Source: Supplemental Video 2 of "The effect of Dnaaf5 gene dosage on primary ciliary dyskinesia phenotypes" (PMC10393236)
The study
The authors used CRISPR-Cas9 in C57BL/6 mice to make two Dnaaf5 alleles, a missense change (C498F, called MIS) equivalent to one found in patients with primary ciliary dyskinesia, and a frameshift null allele (NULL). DNAAF5 is a cytoplasmic factor that helps assemble the dynein motors of motile cilia. They compare allele combinations for cilia function and structure in several tissues.

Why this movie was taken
It is one of a set of recordings of cilia on primary mouse tracheal epithelial cells; this one is from a MIS/MIS animal, and a WT/WT recording serves as the comparison. It is a single-panel, greyscale, transmitted-light high-speed recording of live cells (the methods give phase contrast and Hoffman modulation contrast, in a chamber at 37°C). There is no fluorescent marker. The file has 255 frames of 640 by 480 pixels; frame rate and scale are not stated, and no clock, label or scale bar is visible in the frames supplied.

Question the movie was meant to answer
Do the cilia on MIS/MIS tracheal cells move, and if so, how and where in the field?

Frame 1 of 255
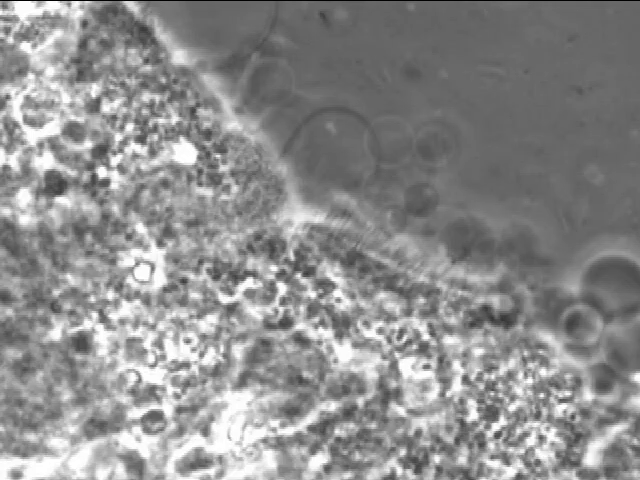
This is a sheet of mouse tracheal epithelium seen edge-on, its multiciliated cells facing open medium. Each such cell normally carries a brush of a few hundred motile cilia. In each cilium, outer and inner dynein arms walk along the nine microtubule doublets, and the sliding is converted into a whip-like stroke that, coordinated between cells, moves mucus along the airway. The dyneins are preassembled in the cytoplasm with help from DNAAF5 before being shipped into the cilium, so a weakened DNAAF5 should leave cilia that are built but short of motors. MIS/MIS cells carry only the C498F version, and the movie asks how much movement that version supports.

Cilia are present: fine, roughly parallel streaks project from the middle stretch of the tissue margin, just beyond the notch, so these cells have probably grown axonemes despite the mutation. The margin on the upper side of the notch is smooth, without an obvious brush, perhaps because the cells there are non-ciliated or their cilia are out of focus. Rounded, pale spheres along the border are probably membrane blebs or swollen, shed cells, suggesting some stress at the edge. Whether the cilia beat cannot be judged from one instant; later frames must show the streaks changing position against the fixed cell bodies.

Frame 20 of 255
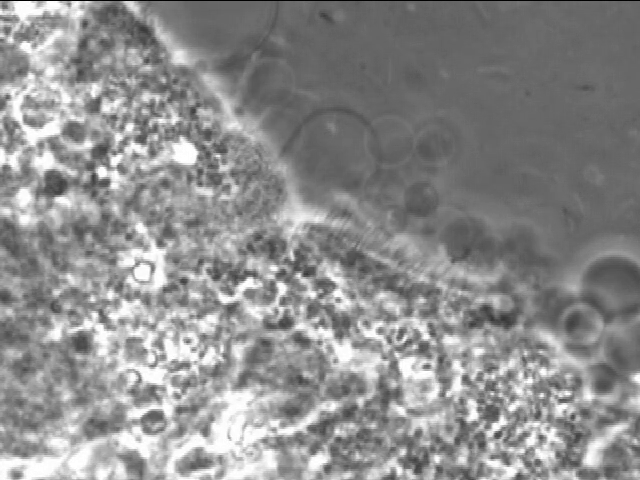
The cilia on these MIS/MIS cells hold still over this interval. The streaks beyond the notch keep the same tilt and spacing from frame to frame, with no bend travelling along them and no swing between two postures. A regular beat happening to match the sampling is unlikely, though a very small tremor could escape notice. The axonemes are therefore present but not visibly producing a stroke, as expected if C498F DNAAF5 leaves too few dynein arms to slide the doublets. The frames cannot show the arms themselves, and with no frame rate, a very slow or intermittent beat remains possible.

The medium gives little sign of ciliary work. Small particles mostly wander individually, with only a slight shared bias along the margin, smaller than their own wandering, and the spheres beside the brush stay put. The cytoplasm is still too: granules in the cells further down the edge hold their places as firmly as those beneath the brush, so neither organelle transport nor shaking by cilia is evident.

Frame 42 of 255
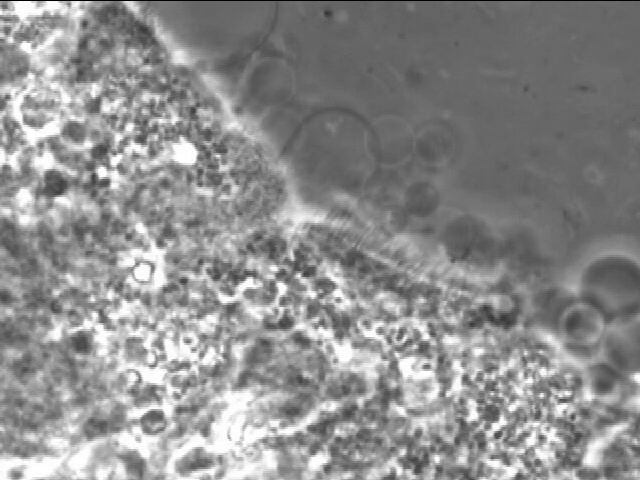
The cilia remain immotile: the brush beyond the notch keeps the same tilt and spacing throughout this second stretch, with no stroke, travelling bend or isolated twitching cilium that I can make out. This makes a brief pause between bouts of beating somewhat less likely, although very slow or rare strokes are still not excluded.

The fluid also reports no clear ciliary work. A dark particle well out from the margin changes from an elongated to a compact profile while staying almost in place, as if tumbling or shifting slightly in depth, and the spheres against the brush are not jostled. Beating cilia would be expected to stir or carry such material.

The failure fits axonemes short of dynein arms because of C498F DNAAF5. However, spheres along the edge leave poor cell health or ATP loss as an alternative, and the granules' steadiness does nothing to exclude it: in other cells, ATP depletion lowers the mobility of particles in the cytoplasm [PMC7514293]. The WT/WT recording is the needed comparison.

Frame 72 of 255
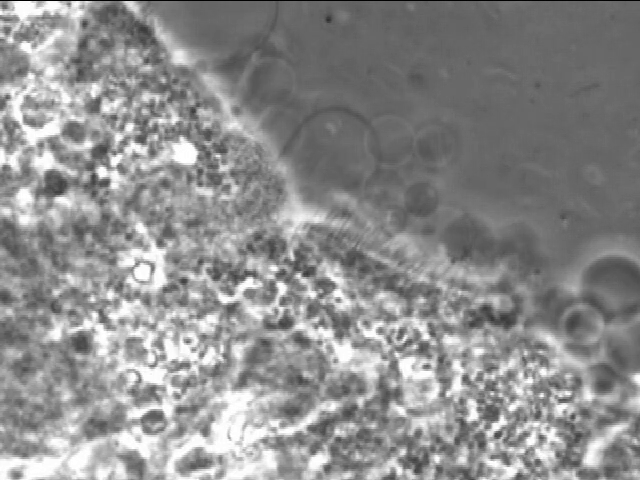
The MIS/MIS cilia still produce no visible stroke: the brush beyond the notch keeps its tilt and spacing through this third stretch, and the spheres lying just above the cilia are not displaced. Immotility along the whole focused brush, rather than stillness in a few cilia, fits a shortage of assembled dynein arms shared by the cell's axonemes, though a general energy failure would look the same.

The medium gives a clearer test of flow this time. A slender particle far from the margin turns to show a longer, tilted profile, another nearer the margin becomes more compact, and small specks shift short distances in different directions. These are probably debris, perhaps shed cilia or bacteria, tumbling by Brownian motion. Such wandering shows that the fluid is free enough for particles to move. Any drift they share along the margin is only about a third of their individual scatter, which argues against vigorous ciliary transport here. The granules in the cells further down the edge hold their places, without streaming.

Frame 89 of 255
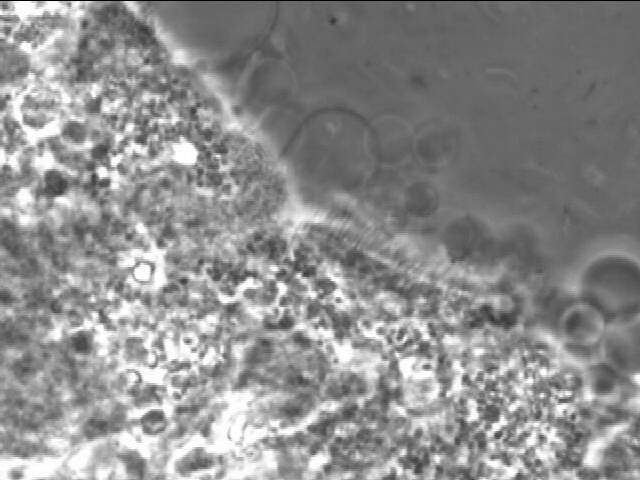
The MIS/MIS cilia make no visible stroke in this interval either. The brush keeps its tilt and spacing while slender debris out in the medium reorients: the tilted rod seen earlier now has a shorter, steeper profile, and the particle nearer the margin looks longer. Both stay roughly in place, so thermal tumbling remains the likely cause, with no clear sign of ciliary flow.

The granules of the cells further down the edge and those in the cytoplasm beneath the brush are equally steady. The stillness is therefore not confined to the axonemes. Crowded cytoplasm can hold granules in place in healthy cells, but low ATP would also quiet it, so this does not help decide between a ciliary motor defect and damage shared by the whole sheet. The border spheres neither grow nor retract visibly, so active blebbing is not seen here.

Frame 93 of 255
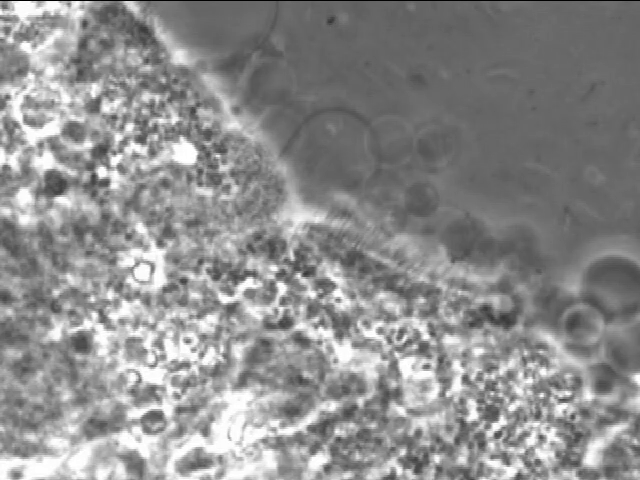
The MIS/MIS cilia stay still relative to their cells even from one frame to the next: across five consecutive frames the brush beyond the notch keeps its tilt and spacing, with no flutter or progressive bend. This short run adds a check on rapid twitching that widely spaced frames could miss. It is weak evidence on slow strokes, because at an unknown but high frame rate it may span only part of one beat cycle.

The epithelium does move, but only as a block: brush, cell bodies and deep cytoplasm shift together by about one hundredth of the brush's height. A jolt shared equally by cilia and cells is probably vibration of the specimen, not ciliary force. Slender debris stays nearly in place and the border spheres are not pushed by the cilia. The tissue therefore shows no sign of ciliary force, still consistent with too few working dynein arms but not separating that from a lack of ATP.

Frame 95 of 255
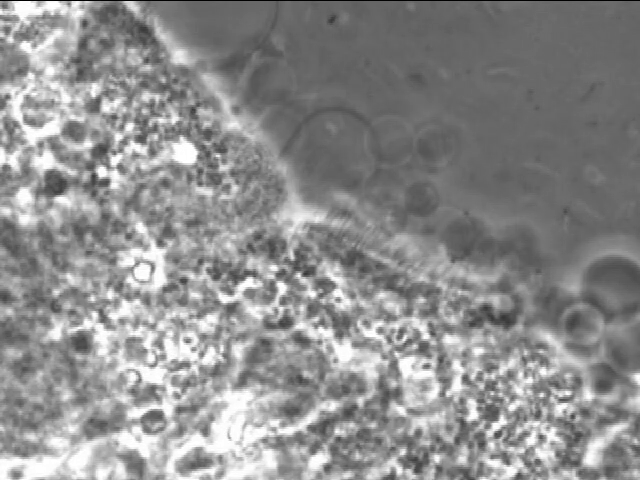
The MIS/MIS cilia do not move relative to their cells across these three consecutive frames: the brush beyond the notch keeps its tilt and spacing, and neither the border spheres nor the slender debris in the medium is carried along. In a working airway epithelium the ciliary brush would be expected to be the most changeable part of such a recording. Here the cytoplasm deep to the notch changes as much as the brush does, because the whole epithelium is shifting very slightly as a block. Vacuoles and granule clusters keep their places relative to one another, so I would not read the flicker as organelle transport.

The interval is too short to add much about slow or intermittent strokes. It agrees with axonemes left short of working dynein arms by C498F DNAAF5, but does nothing further to exclude a lack of ATP.

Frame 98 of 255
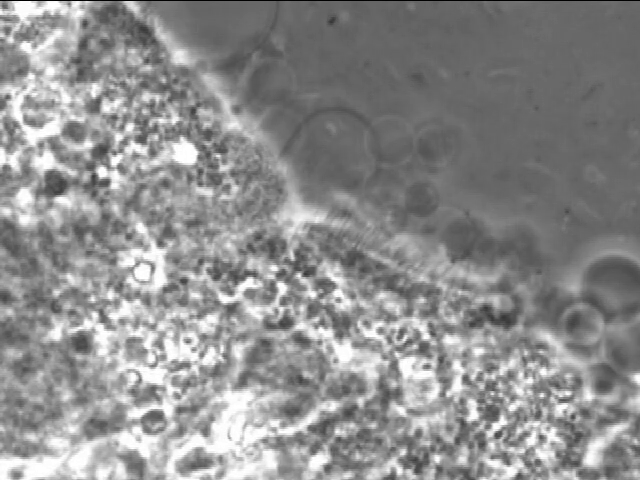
The MIS/MIS cilia remain immotile over these four consecutive frames: the brush beyond the notch keeps its tilt and spacing, with no bend or twitch. The cytoplasm deep to the smooth margin keeps its vacuoles and granule clusters in fixed arrangement while the whole epithelium continues to shift very slightly as a block, so neither organelle transport nor contraction of the tissue is evident. That shared shift, about one hundredth of the brush's height, is too small to have masked a stroke in the focused brush.

In the medium, the slender particle nearest the brush changes its profile slightly without travelling, again probably thermal tumbling rather than a ciliary current. The interval is consistent with too few working dynein arms but is too brief to add much against slow or rare beating, and it cannot tell motor loss from ATP shortage.

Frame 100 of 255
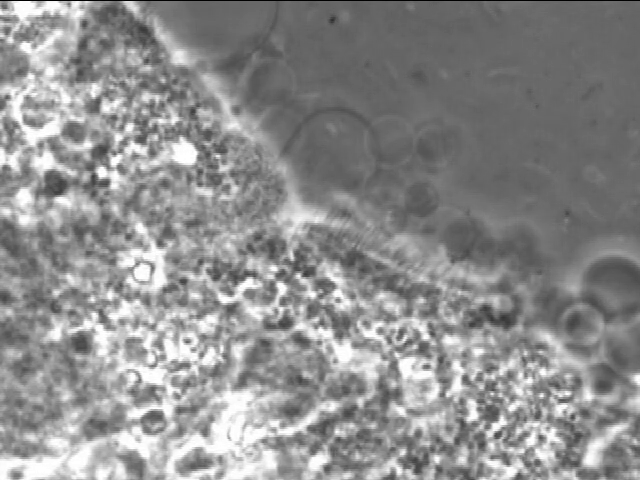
The MIS/MIS cilia stay still across these three consecutive frames, with the brush beyond the notch keeping its tilt and spacing. The vacuoles and granule clusters in the cytoplasm deep to it also hold their arrangement, and brush and cytoplasm share the same very slight shift as a block. Out in the medium, the slender debris changes profile a little without travelling, so there is still no sign of a ciliary current.

This short interval adds little against slow or rare strokes. Stillness alone also cannot separate missing motors from missing fuel. In other cilia and flagella, ATP loss locks dynein arms onto the neighbouring doublets and stiffens the axoneme, whereas axonemes short of arms should bend more easily when pushed. Nothing visibly pushes this brush here, so its stiffness goes untested, and a shortage of dynein arms from C498F DNAAF5 remains the probable rather than proven cause.

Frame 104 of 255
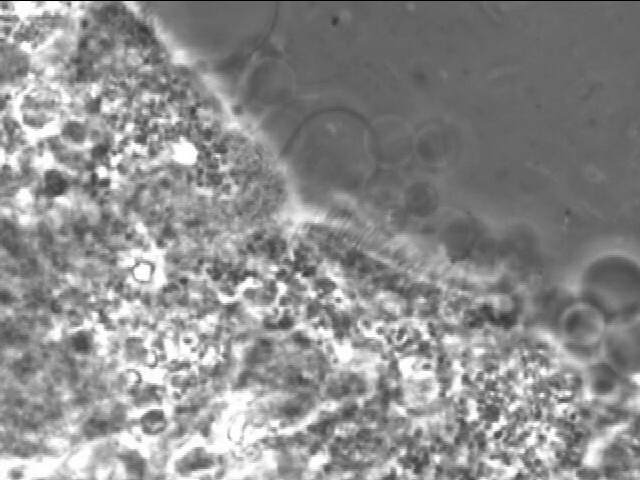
The MIS/MIS cilia still generate no visible stroke: over these five consecutive frames the brush beyond the notch keeps its tilt and spacing, and the spheres above it stay put. In other dynein-assembly defects, a few remaining arms can leave cilia twitching weakly or stiffly instead of fully still. I see no such residual movement here, so any arms that C498F DNAAF5 does help assemble are probably too few, or too poorly placed, to bend these axonemes, although an ATP shortage would also stop them and a slow twitch could outlast so short a run.

The epithelium has been swaying very slightly from side to side as a block since just before frame 90. The sway is rhythmic enough to be mistaken for beating, but deep cytoplasm carries it as strongly as the brush, so it is probably vibration of the specimen. Out in the medium, the dark particle far from the margin shifts very slightly and the speck nearest the brush stays compact, without the shared drift a ciliary current would impose.

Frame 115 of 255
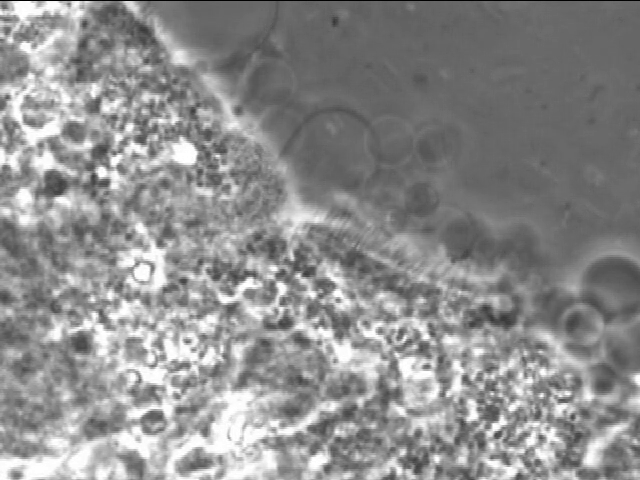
The MIS/MIS cilia remain immotile over this slightly longer interval: the brush beyond the notch keeps its tilt and spacing, and the spheres above it stay put. The cytoplasm of the neighbouring cells, deep to the smooth margin, also keeps its vacuoles and granules in arrangement, and the block-like sway of the whole epithelium is weakening, as a knock to the specimen would.

The medium carries no vigorous current. The particle nearest the brush goes from compact to slender, and the dark one far from the margin looks longer, yet both stay almost in place, as expected of thermal tumbling; across the debris there is at most a slight common bias along the margin, smaller than the wandering. At this scale viscosity stops fluid almost as soon as the driving force ends, so the weak motion reports on the cilia now and says little about earlier beating. With nearly half the recording passed without a stroke, C498F DNAAF5 probably supports too little dynein assembly for beating here, though ATP shortage remains possible.

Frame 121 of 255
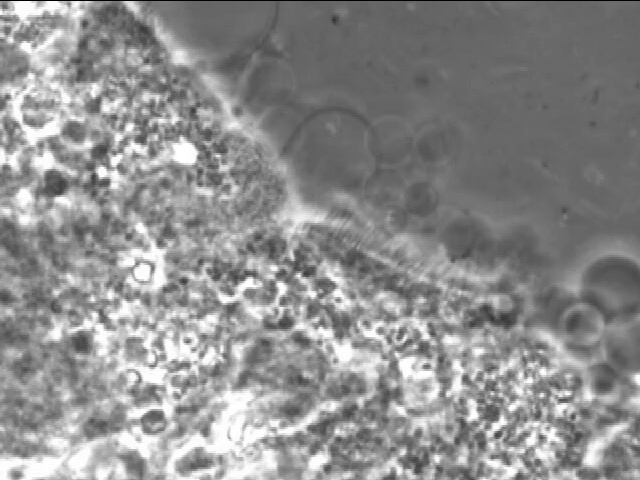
The MIS/MIS cilia remain immotile: across seven consecutive frames the brush beyond the notch keeps its tilt and spacing, with no stroke, bend or twitch, and the spheres above it are not jostled. The cytoplasm deep to the smooth margin also keeps its vacuoles and granules in arrangement, moving only with the last of the block-like sway.

In the medium, the particle nearest the brush returns from a slender to a compact profile, reversing the change seen in the previous interval, while a tilted rod farther out steepens. Neither travels appreciably. Such back-and-forth turning without transport suits random thermal rotation, whereas a sustained ciliary current should also carry the particles along the margin.

The interval therefore adds modest support for absent fluid propulsion. It still fits too little dynein assembly by C498F DNAAF5, without excluding ATP shortage or very slow, rare strokes.

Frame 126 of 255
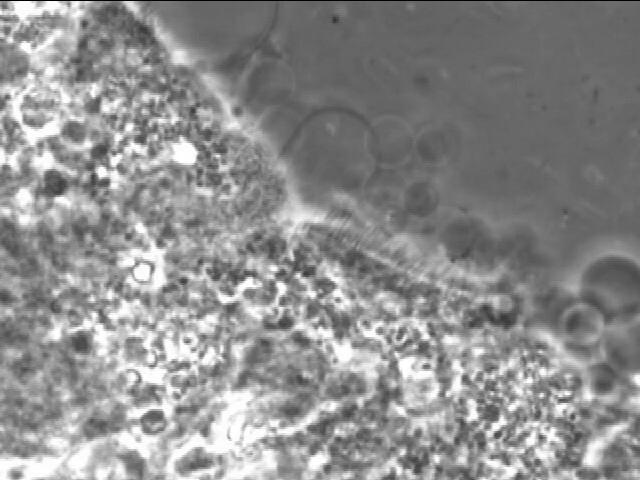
The MIS/MIS cilia stay immotile over these six consecutive frames: the brush beyond the notch keeps its tilt and spacing, with no bend or twitch, and the spheres above it stay in place. The cells well behind the margin keep their vacuoles and granule clusters in fixed arrangement, so organelle transport is not apparent. The whole epithelium makes one more minute sideways step, by less than a hundredth of the brush's height. Brush and deep cells take it together without a swing back, so hidden beating is an unlikely cause.

In the medium, the particle nearest the brush becomes fainter and less compact without travelling, probably by tumbling or shifting in depth, and nearby debris shows no common drift.

About halfway through the recording, the focused cilia have shown no visible stroke. That still fits too little dynein assembly by C498F DNAAF5, but this short interval adds little against rare strokes or ATP shortage.

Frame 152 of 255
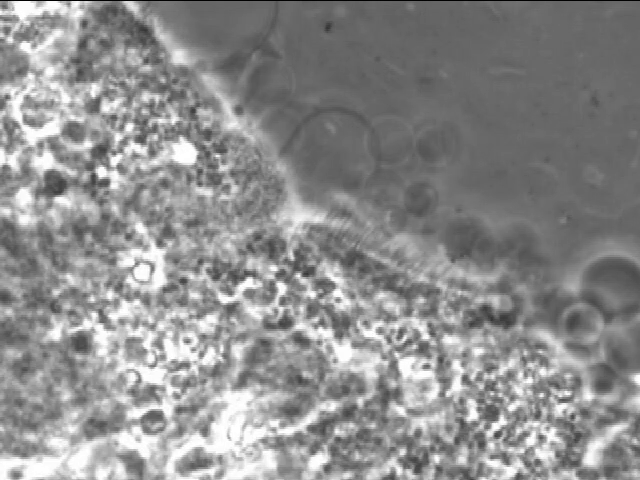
The MIS/MIS cilia remain immotile through this longer stretch: the brush beyond the notch keeps its tilt and spacing, with no stroke, travelling bend or twitch, and the spheres above it are not jostled.

The medium shows small, uneven displacements. The dark particle far from the margin and the speck nearest the brush each shift slightly toward the tissue, but a slender rod between them barely moves, and other faint debris fades or appears as it tumbles or changes depth. Taken together, the debris edges slightly along the margin, away from the smooth stretch, by less than half of what each particle wanders on its own. A weak background drift therefore adds to the Brownian motion; convection or cilia outside the field could drive it, but the still brush cannot.

The granules of the cells further down the edge hold their places and the adjoining spheres their size, so neither swelling nor blebbing is visibly progressing. This still fits too little dynein assembly by C498F DNAAF5, with ATP shortage unexcluded.

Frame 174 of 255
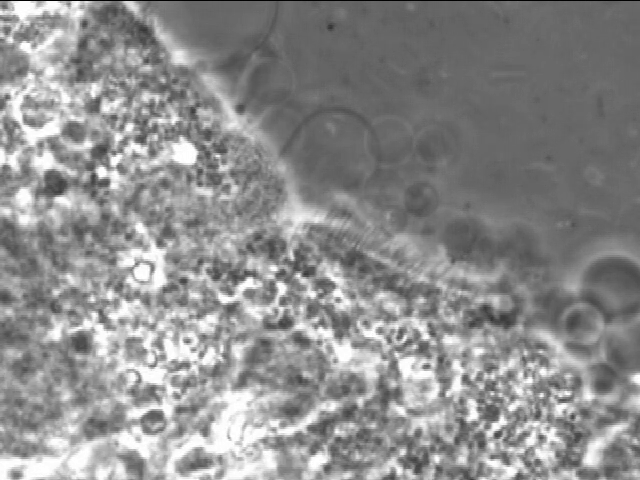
The MIS/MIS cilia remain immotile through this stretch: the brush beyond the notch keeps its tilt and spacing, with no stroke, bend or twitch, including at its far end, where it meets the granule-packed cells.

The medium now weakens the idea of settling toward the tissue. The dark particle far from the margin becomes more compact but no longer approaches the tissue, and the speck nearest the brush edges slightly away from it. A particle farther along shifts a little toward the large spheres and shows a more elongated, paired profile. These unequal displacements are mostly Brownian wandering and tumbling, but about three quarters of the debris again ends slightly further along the margin, so the weak background drift persists. A brush that does not move cannot be its source.

The granules further down the edge keep their places, and the adjoining spheres neither swell nor detach. The ciliary stillness therefore accompanies no visible worsening of the cells, but a stable outline does not show that they have ATP. Too little dynein assembly by C498F DNAAF5 remains the probable cause.

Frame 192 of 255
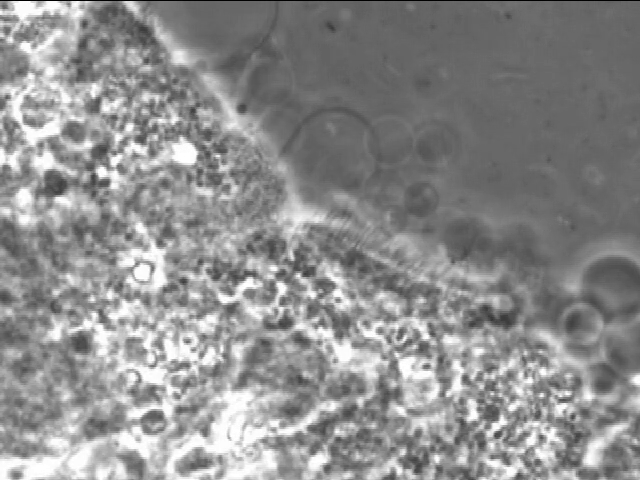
The MIS/MIS cilia still make no visible stroke: the brush beyond the notch keeps its tilt and spacing, and the spheres above it are not swept aside. The thin dark line at the brush's outer edge, where two spheres meet beside a speck, has been present since the opening frames and stands out again here after looking fainter. It keeps its angle, with no return swing or travelling bend, so it is more likely the contact between the spheres, or a rod-like particle resting there, than a beating cilium. The cilia themselves are no crisper than earlier in the recording.

In the medium, the dark particle far from the margin turns from compact to elongated almost in place. The paired particle near the large spheres also changes its tilt, with no clear shared drift in this interval. Tumbling without transport again argues against ciliary flow, consistent with too little dynein assembly by C498F DNAAF5, though ATP shortage remains possible. Granules further down the edge hold their places.

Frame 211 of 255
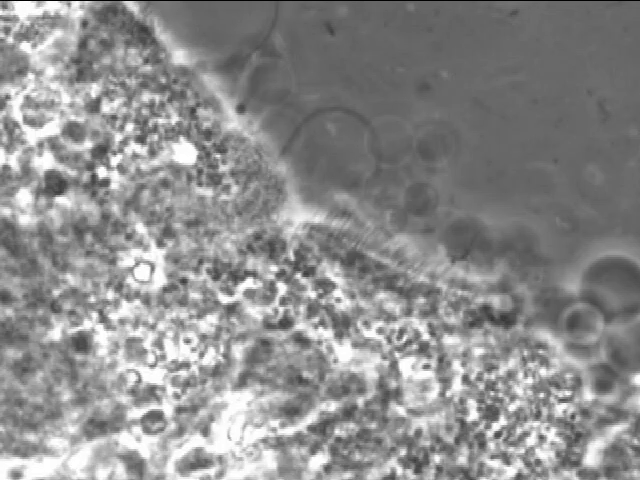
The MIS/MIS cilia remain immotile through this interval: the brush beyond the notch keeps its tilt and spacing. The thin line at its outer edge stays beside the same speck at nearly the same angle, with no swing or recovery. That weakens a residual beat as its explanation and favours the contact between two spheres, or a rod-like particle resting against the brush.

In the medium, the dark particle far from the margin steepens almost in place, a small speck beyond it lengthens, and a pale rod farther along fades while other debris becomes clearer. These unequal changes again suit tumbling and movement through focus. A slight shared drift along the margin underlies them, still well below the individual wandering and not attributable to a brush that does not move. The granules further down the edge hold their places beside spheres of steady size. Too little dynein assembly by C498F DNAAF5 remains the probable cause, with ATP shortage unexcluded.

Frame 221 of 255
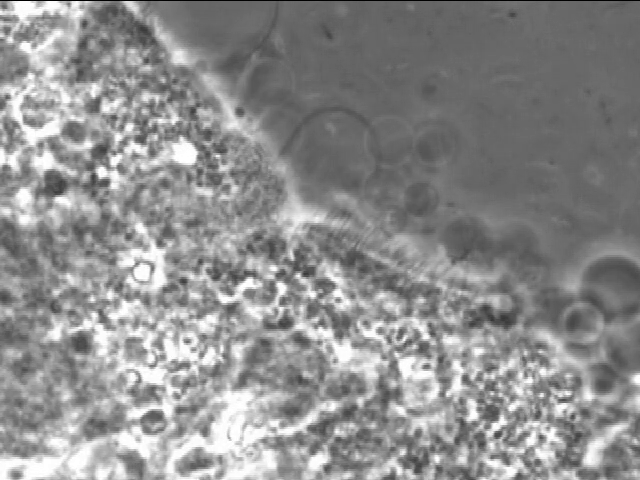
The MIS/MIS cilia remain immotile through this short interval: the brush beyond the notch keeps its tilt and spacing in every frame, with no stroke, bend or twitch. The cilia near the notch hold the same angle and the same sharpness throughout. The thin line at the brush's outer edge also stays beside its speck without swinging, which further supports a fixed structure or resting debris.

In the medium, a small speck far from the margin goes from elongated to compact, a tilted rod fades, and a pale curved particle becomes clearer, with no shared drift along the tissue in so few frames. Brownian tumbling and movement through focus explain this without a ciliary current. Granules further down the edge hold their places. Too little dynein assembly by C498F DNAAF5 remains probable, with ATP shortage unexcluded.

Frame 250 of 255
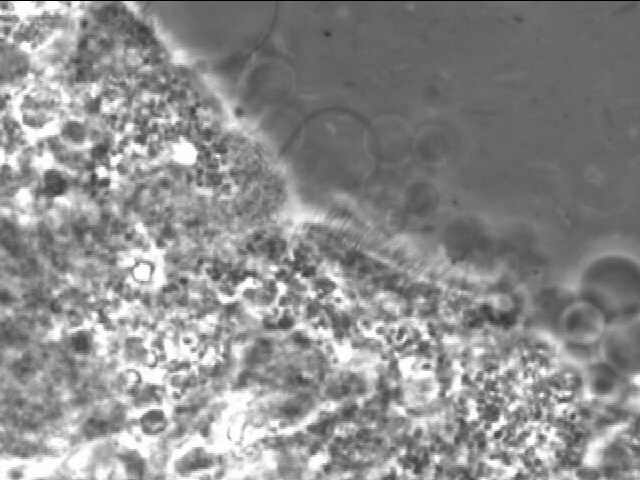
The MIS/MIS cilia remain immotile almost to the end of the recording: the brush beyond the notch keeps its tilt and spacing, with no stroke, bend or twitch, and the cilia near the notch keep the same angle.

In the medium, the dark particle far from the margin turns from elongated to compact almost in place, pale rods become clearer, and a small dark speck comes into view near the large spheres. No clear shared drift along the margin accompanies these changes, so tumbling and movement through focus still explain them. Granules further down the edge hold their places beside spheres of steady size.

The answer for this field is therefore cilia that are built but not visibly beating. Too little dynein assembly by C498F DNAAF5 is the probable cause. The WT/WT recording, whose cilia beat along the whole margin, shows that beating can be recorded in such preparations, but excluding ATP shortage in these particular cells would need a test of their viability.

